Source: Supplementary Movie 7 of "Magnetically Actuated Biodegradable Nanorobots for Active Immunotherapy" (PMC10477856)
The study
The authors make porous calcium carbonate particles, about 500 nm across, that carry the antigen ovalbumin (OVA) and superparamagnetic iron oxide (together OVA-CaCO3-SPIO, "OCS-robots"). They drive them with a rotating magnetic field from three orthogonal Helmholtz coil pairs and test them as a cancer vaccine carrier for dendritic cells and mouse melanoma.

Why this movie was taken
It belongs to the tests of magnetic control of a robot near cells, which the paper describes in diluted whole blood. The input pitch angle of the field can be set, for example to 0° or 90°; this movie probably uses 0°, but the file does not say so. Single panel, greyscale transmitted-light view, no fluorescent marker. The red line drawn on the image appears to be the tracked path of the robot. Scale bar 10 µm. Frame interval, field frequency, total real time and blood species are not given in the text available.

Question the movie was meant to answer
How does the robot behave under the rotating field, and what, if anything, happens to cells near it?

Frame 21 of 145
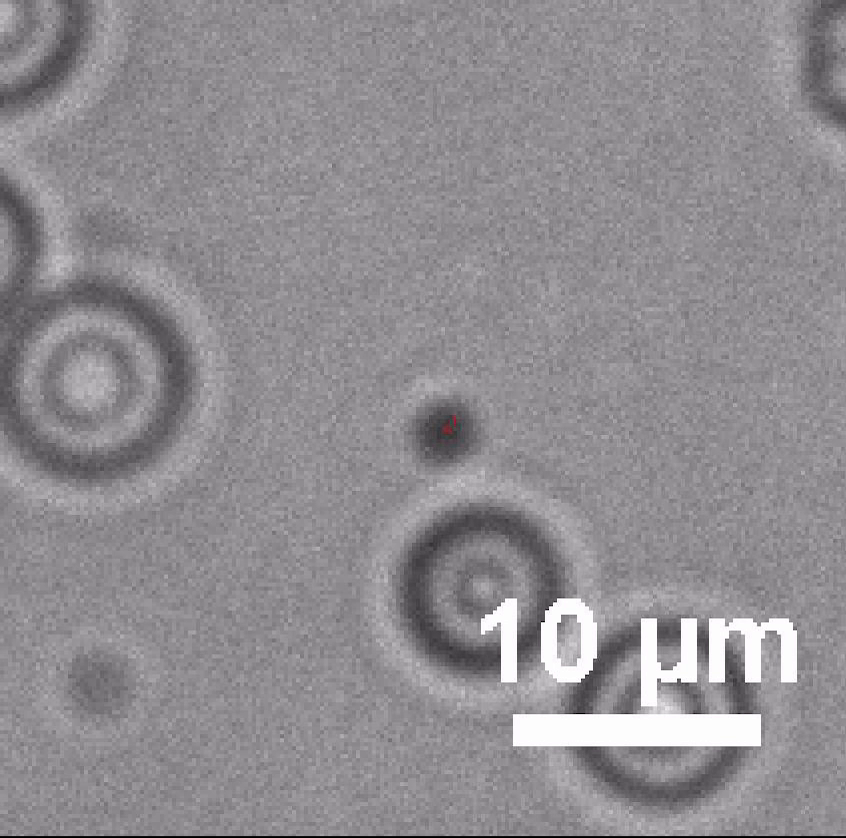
This is a sparse suspension of cells, probably red blood cells from the diluted blood, sharing fluid with one OCS-robot. The cells are round and roughly 6 to 8 µm across, which fits erythrocytes: flexible, haemoglobin-filled bags that cannot swim and move only by diffusion, flow or contact. Their concentric rings are largely diffraction and defocus, so they should not be read as nuclei or organelles.

The robot is the compact, dark, tracked body. It looks about 1.5–2 µm wide, larger than a 500 nm particle, so blur or a small cluster is likely. Its iron oxide lets a rotating field apply torque and spin it. At this scale viscosity dominates, so spinning alone gives little net travel; a nearby surface can turn rotation into rolling. The cells lack such a magnetic handle. The opening title reads "The OCS-robot transporting a single cell", so the test is whether the driven robot can move one cell, and whether it disturbs that cell.

This is the first image of the specimen, and the track is only a starting mark, so the robot's motion cannot yet be judged. It lies about 2 µm from the nearest cell's edge, without visible contact, and that cell's outline is round and intact. A fainter small body elsewhere could be a platelet or an out-of-focus particle.

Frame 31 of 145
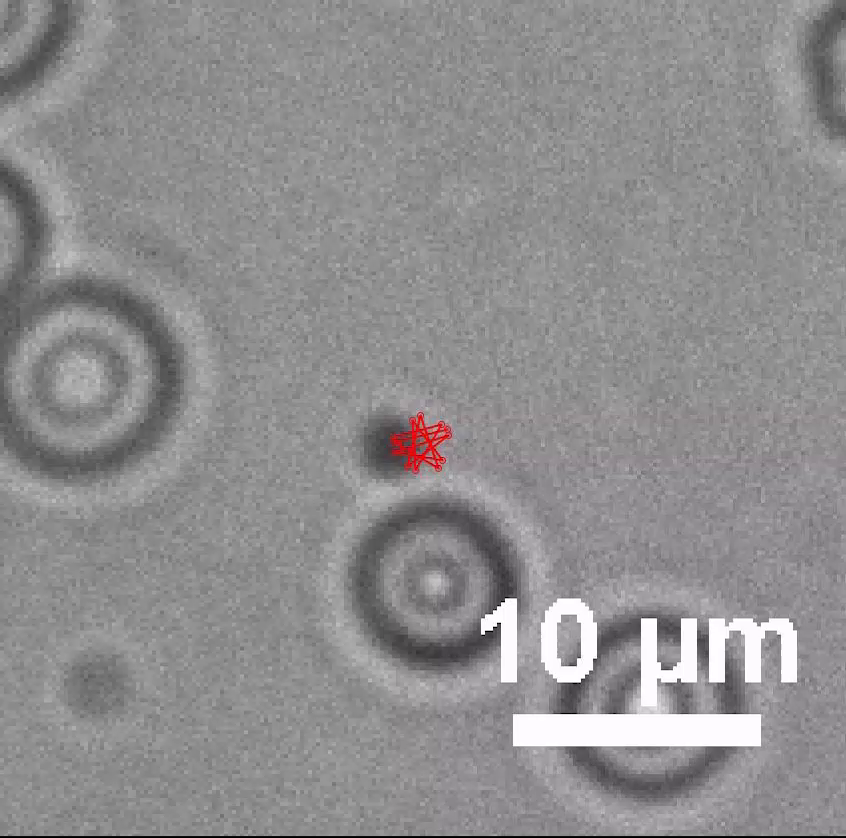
The robot is circling under what is almost certainly the rotating field. Its successive positions make a star about 2.4 µm across around a nearly fixed centre, too regular for Brownian motion. Each leg of the star crosses the orbit, so between tracked positions the robot turns about three-fifths of a turn clockwise or two-fifths counterclockwise, or more. The track has about two such legs per new image, so at least 1.2 clockwise turns, or 0.8 counterclockwise, pass between images and the speed seen by eye is not the true one.

The neighbouring red cell moves about 2 µm, some 17° clockwise around the orbit centre and about 0.7 µm inward, while the other bodies move only about 0.6 µm or less. Its direction favours a clockwise robot. Part of its motion may be shared drift, but the excess suggests that the robot is stirring viscous fluid and dragging the cell along. The robot's image reaches the cell's edge in two consecutive images, so brief pushing is also possible, though blur hides whether the membranes touched. The cell stays round, so there is no visible sign of damage.

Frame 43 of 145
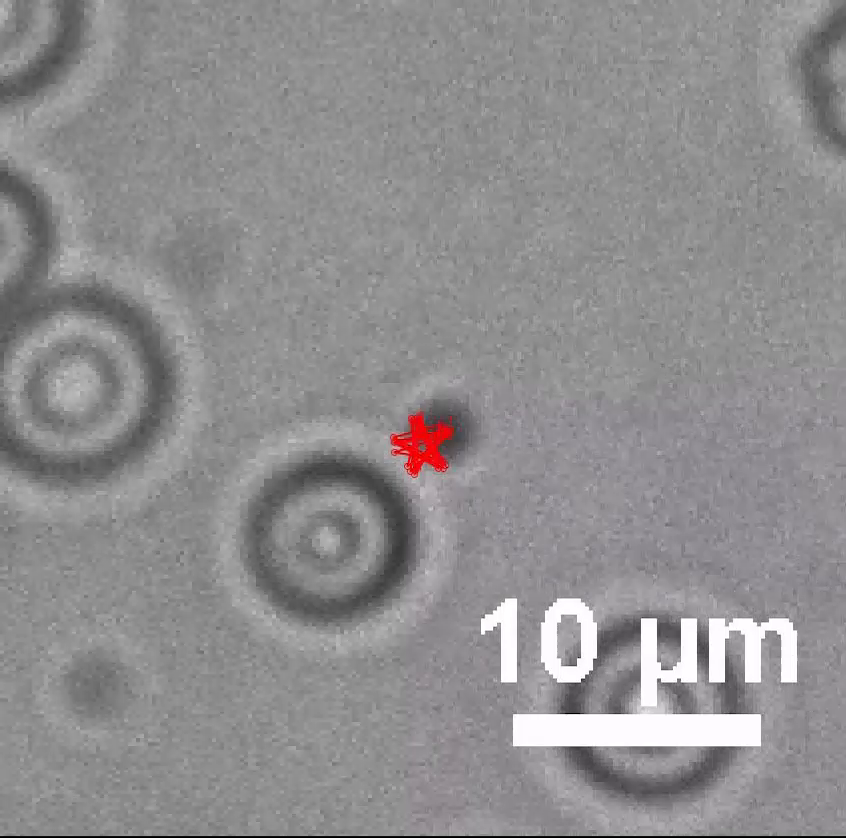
The robot's rotation is now carrying the neighbouring red cell around it like a passive passenger. The cell travels nearly 5 µm, swinging about 50° clockwise around the robot's almost fixed orbit centre at about 5–5.5 µm, while other cells move about 0.5 µm or less, so shared drift cannot explain it. If the robot turns clockwise, as the cell's path suggests, it makes at least eight turns meanwhile. The cell therefore advances no more than about 6° per turn, so it is not firmly attached.

The cell speeds up smoothly rather than jumping: its steps between images grow from about 0.3 to 0.9 µm as the robot's image merges with its edge, then stay near 0.9 µm as the robot appears on the far side. A rotor in viscous fluid drags the surrounding liquid in its own sense, which could supply this motion. The robot also passes the cell unseen between images, so repeated contact could contribute and the two cannot be separated here. The cell remains round, with no dent where the images merge.

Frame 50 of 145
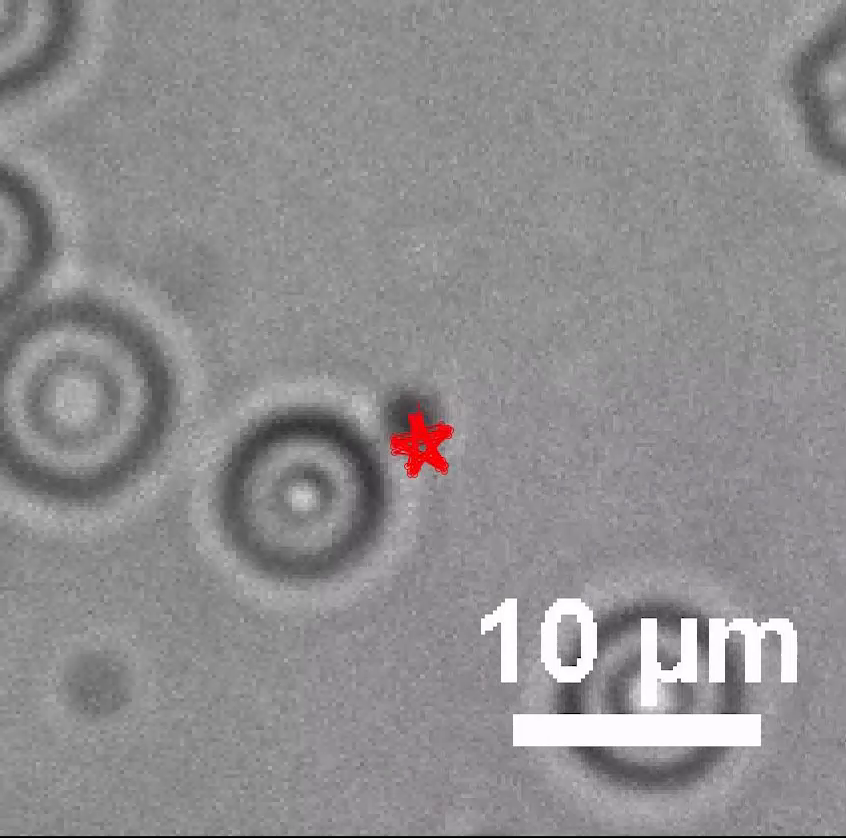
The robot is still dragging its neighbour around it. The cell advances roughly 23° clockwise around the orbit centre, about 2 µm, with one pause of about 0.2 µm followed by three steps of 0.7–0.8 µm. The robot appears at five successive stations around its orbit, but its track records crossings between them, so it makes roughly five clockwise turns rather than one. The cell thus gains about 5° per turn, and its pause cannot be tied to one part of an orbit.

The cell shifts about 0.4 µm outward, then back inward. An uneven flow around an off-centre rotor could do both, whereas simple pushing would explain only the outward part. Their images overlap, so brief contact or weak sticking remains possible. More distant cells move only about 0.5 µm and do not follow the clockwise path, so the strong coupling is short-range. The cell keeps its round, intact outline.

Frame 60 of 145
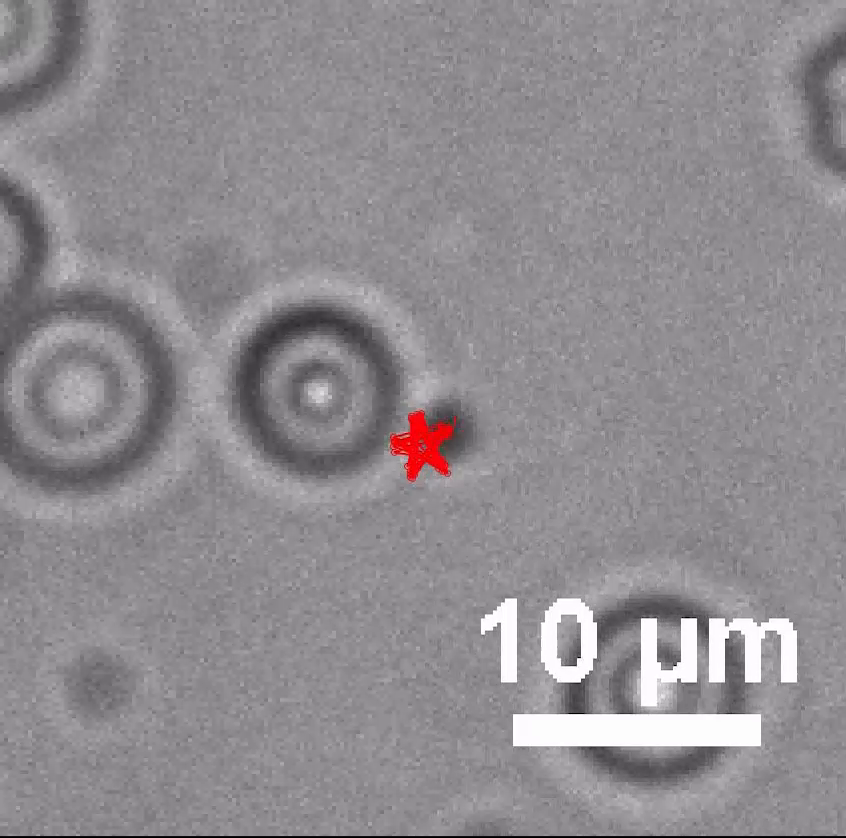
The robot keeps carrying the red cell around it. The cell moves about 4 µm, some 50° clockwise around the orbit centre, while the robot makes about seven clockwise turns, counting those that its track records between images. The gain of about 7° per turn is somewhat larger than just before, as the cell circles closer in.

The cell now glides almost continuously, by 0.6–1.0 µm between images. A persistent swirl of viscous fluid could produce such steady transport. However, at a centre distance near 5 µm the robot's image reaches the cell's rim on each turn, so repeated close passes or touches could do so as well. Their images merge as the robot sweeps the near side, but the cell does not follow it away, arguing against firm adhesion.

The cell ends slightly closer to the orbit centre, round and intact, with no dent at the merged edge. The adjacent cell shifts only about 0.4 µm, so the strong effect remains local.

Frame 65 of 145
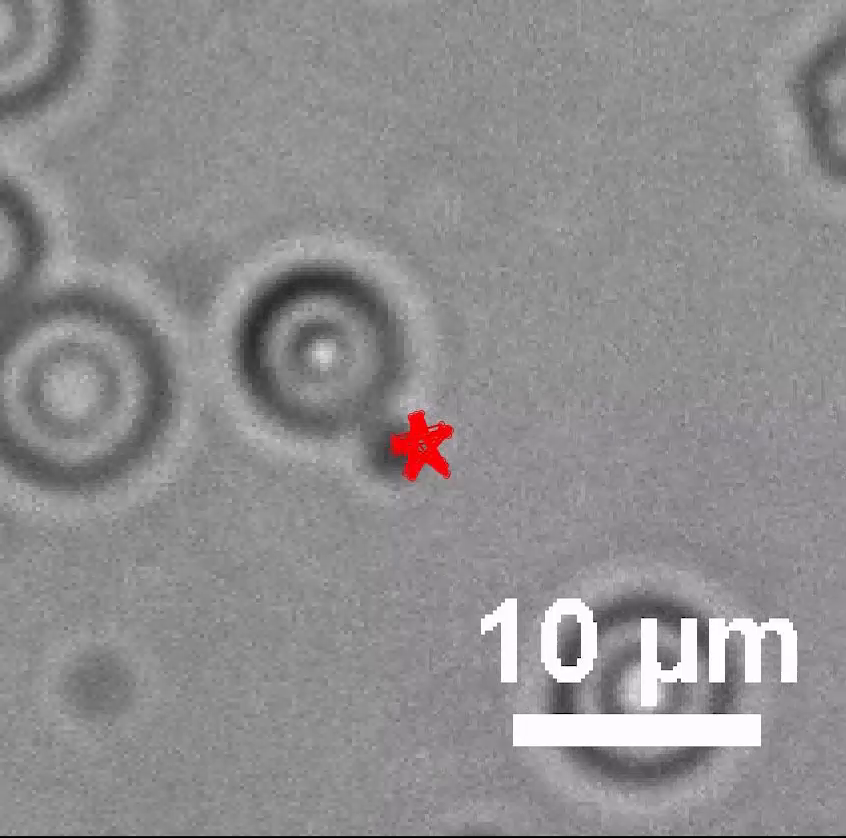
The robot keeps circling, but the red cell is now moving outward as it is carried round. It glides about 1.6 µm in three nearly equal steps, advancing some 15° clockwise as its distance from the orbit centre grows from about 4.8 to 5.7 µm. The robot appears on its far side, underneath, then at the cell's near edge.

Its track shows that it also sweeps past the cell between these images, so the outward drift cannot be timed against its passes. Each pass could nudge the cell outward, or the robot's off-centre path could make the local flow alternately radial and tangential. Shared drift of a few tenths of a micrometre may contribute, since neighbouring cells shift by a similar amount.

At the end the robot overlaps the cell's rim, which looks fainter there. Merged diffraction patterns could explain this as well as a shallow dent, so contact stays unproven. The cell is otherwise round, with no sign of rupture.

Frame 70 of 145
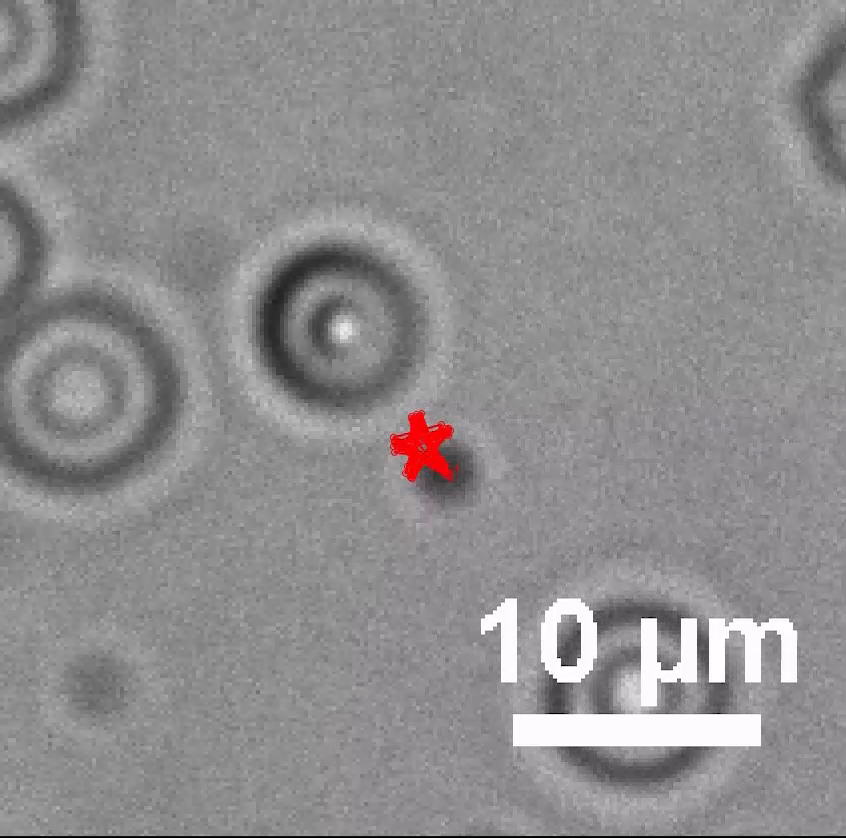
The robot's hold on the red cell is weakening, and it leaves the cell intact. The cell travels about 1.2 µm, some 12–13° clockwise around the orbit centre, but its steps shrink from about 0.6 to 0.3 µm as its distance rises only from about 5.7 to 6.0 µm. The robot's images run from its near side to its far side, but it also turns unseen between them, so the slowing cannot be assigned to a single departure.

At this distance the robot's image only just reaches the rim even on its near side. The cell may therefore be losing close contact, leaving a weaker swirl, though past advances varied too much to prove this.

A clear gap opens and the rim becomes continuous again, so no lasting dent or firm adhesion is visible. That side stays paler with the robot gone, suggesting that cell tilt or optics contributed to its earlier faintness. Other cells shift only about 0.2–0.4 µm.

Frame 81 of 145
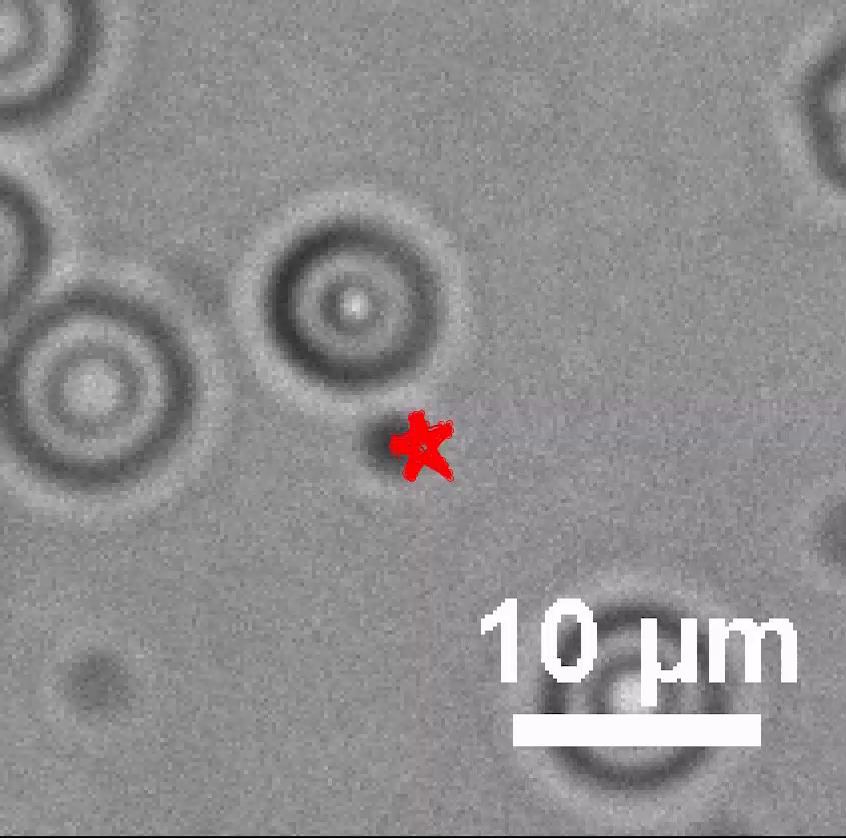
The red cell is slipping out of the robot's grip. The robot keeps circling its fixed centre, at least eight clockwise turns when its track's unseen crossings are counted, yet the cell advances only about 8°, roughly 1° per turn compared with about 5–7° when it was closest. For most of the interval it shifts only about 0.3 µm net. Even when the robot's image meets its rim, it barely moves and is not pulled along, which argues against adhesion or strong pushing.

The fall in speed is steep for the small increase in distance. A fading swirl alone may not explain it; the loss of very close passes, or a change in the cell's tilt or height, could contribute.

The cell then moves about 0.8 µm late, ending some 6.4 µm from the orbit centre. The adjacent cell shifts about 0.4 µm in a similar direction, so shared drift probably contributes; robot-driven flow may supply the rest.

The cell's paler side has regained contrast and its diffraction rings are more concentric, fitting a slight change of tilt or focus rather than membrane damage. Its outline stays round and intact.

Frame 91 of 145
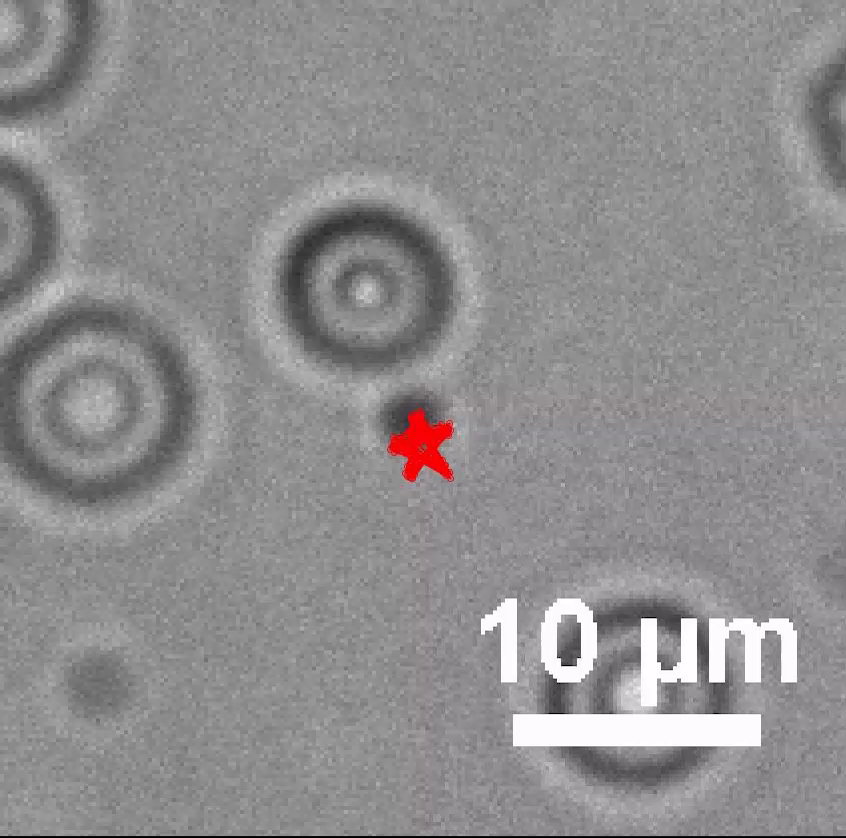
The robot's hold on the red cell is now so weak that it barely stands out from background motion. For most of the interval the cell shifts only about 0.3 µm or less between images, even while the robot is repeatedly caught on its near side. It then moves about 0.7 µm over two consecutive steps, of about 0.3 and 0.4 µm, as the robot reappears there. That movement is mostly clockwise and slightly outward, ending about 6.8 µm from the orbit centre, and a pale gap remains between robot and rim. Flow through the fluid therefore fits better than a shove.

However, the adjacent cell moves about 0.7 µm the opposite way, which neither shared drift nor a simple clockwise swirl explains. Brownian motion or local flow probably contributes to both, so the late movement cannot be credited firmly to the robot.

The robot still circles in place, but its sampled positions repeat and skip, so turns and direction cannot be counted here. The red cell remains round and intact.

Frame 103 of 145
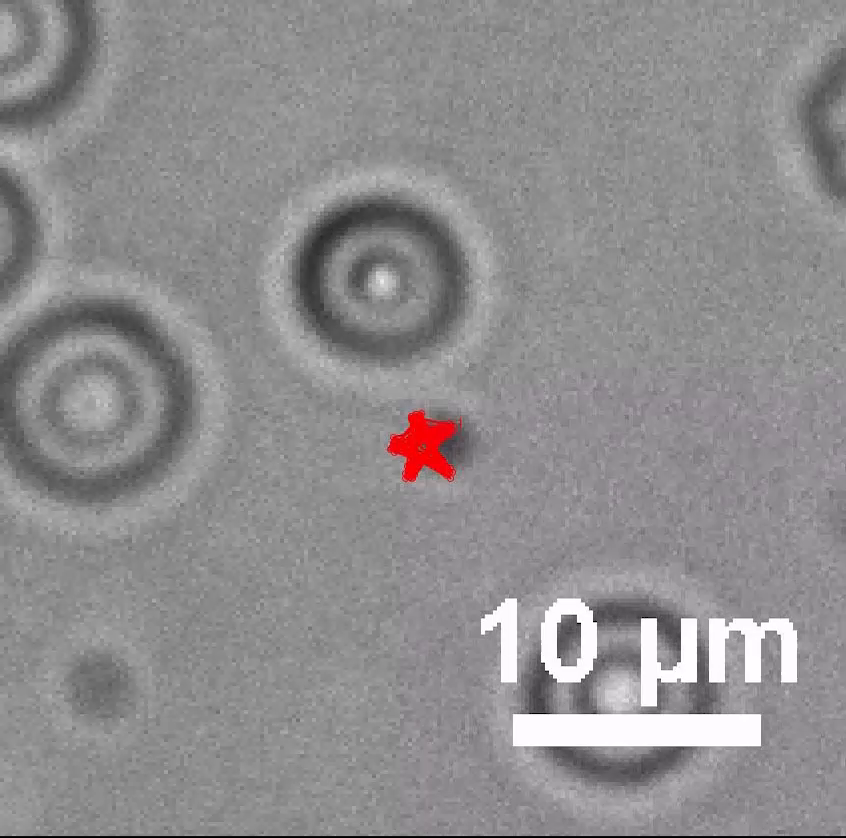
The robot keeps circling in place, and the red cell continues to creep around it, now separated from it by a clear gap. The cell moves about 0.7 µm in total, in small steps with pauses rather than a jump, advancing roughly 5–6° clockwise to about 7 µm from the orbit centre. A weak residual swirl would fit that direction without contact, but a cell on the opposite side of the robot, about 13 µm away, shifts just as far the other way. One swirl could give both directions, yet it should fade with distance, so drift, Brownian motion or flow near the glass probably contributes.

The robot's sampled positions now fall between its former five stations and once step apparently backward. This probably reflects changing sampling or slight unevenness in its spin rather than true reversal, so turns still cannot be counted.

The red cell's rim and centre change contrast back and forth, consistent with wobble or focus; its outline stays round and intact.

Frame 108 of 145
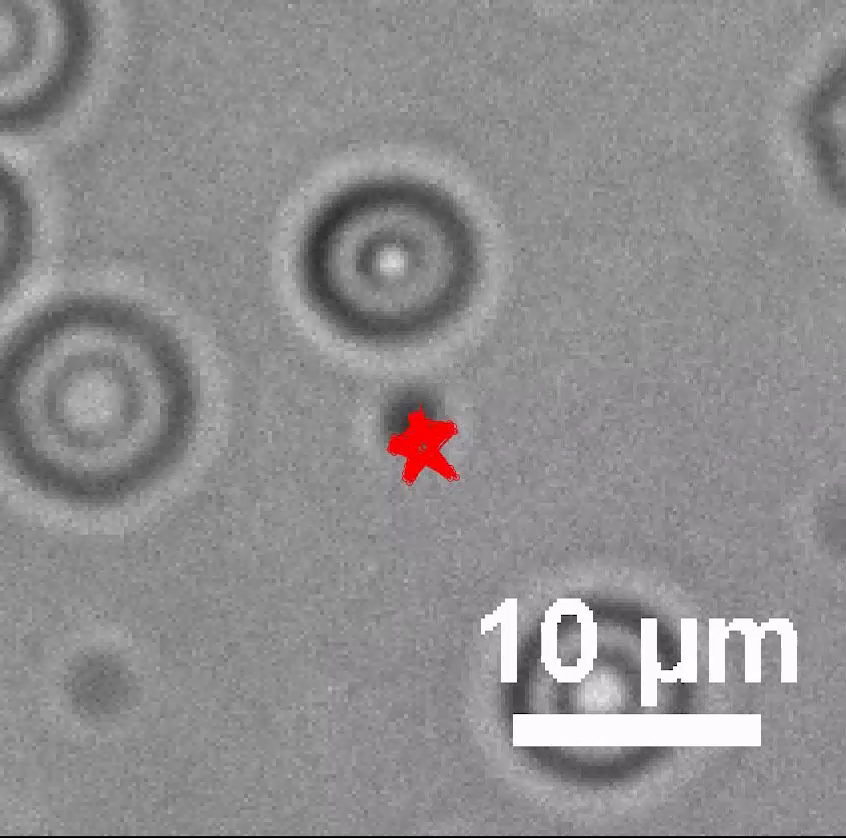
The robot keeps sweeping around its fixed centre, but the red cell is mainly moving away instead of being carried round. The robot appears in order on its far flank, underneath, on the opposite flank and then beside the cell. This order looks clockwise, but it is a sampled view of a faster rotation, several turns in all if the track's earlier pattern still holds. The regular order supports the view that the recent backward step was a sampling effect.

The red cell shifts about 0.9 µm in small steps, advancing only about 4° clockwise while its distance from the orbit centre grows from about 7 to 7.7 µm. At that distance the robot cannot reach the rim from any part of its orbit, so direct pushing is excluded. The cell across the robot shifts about 0.8 µm, partly clockwise but also inward, while the adjacent cell barely moves. Neither a simple swirl nor uniform drift explains all three; Brownian motion and uneven local flow probably contribute. The red cell remains round and intact.

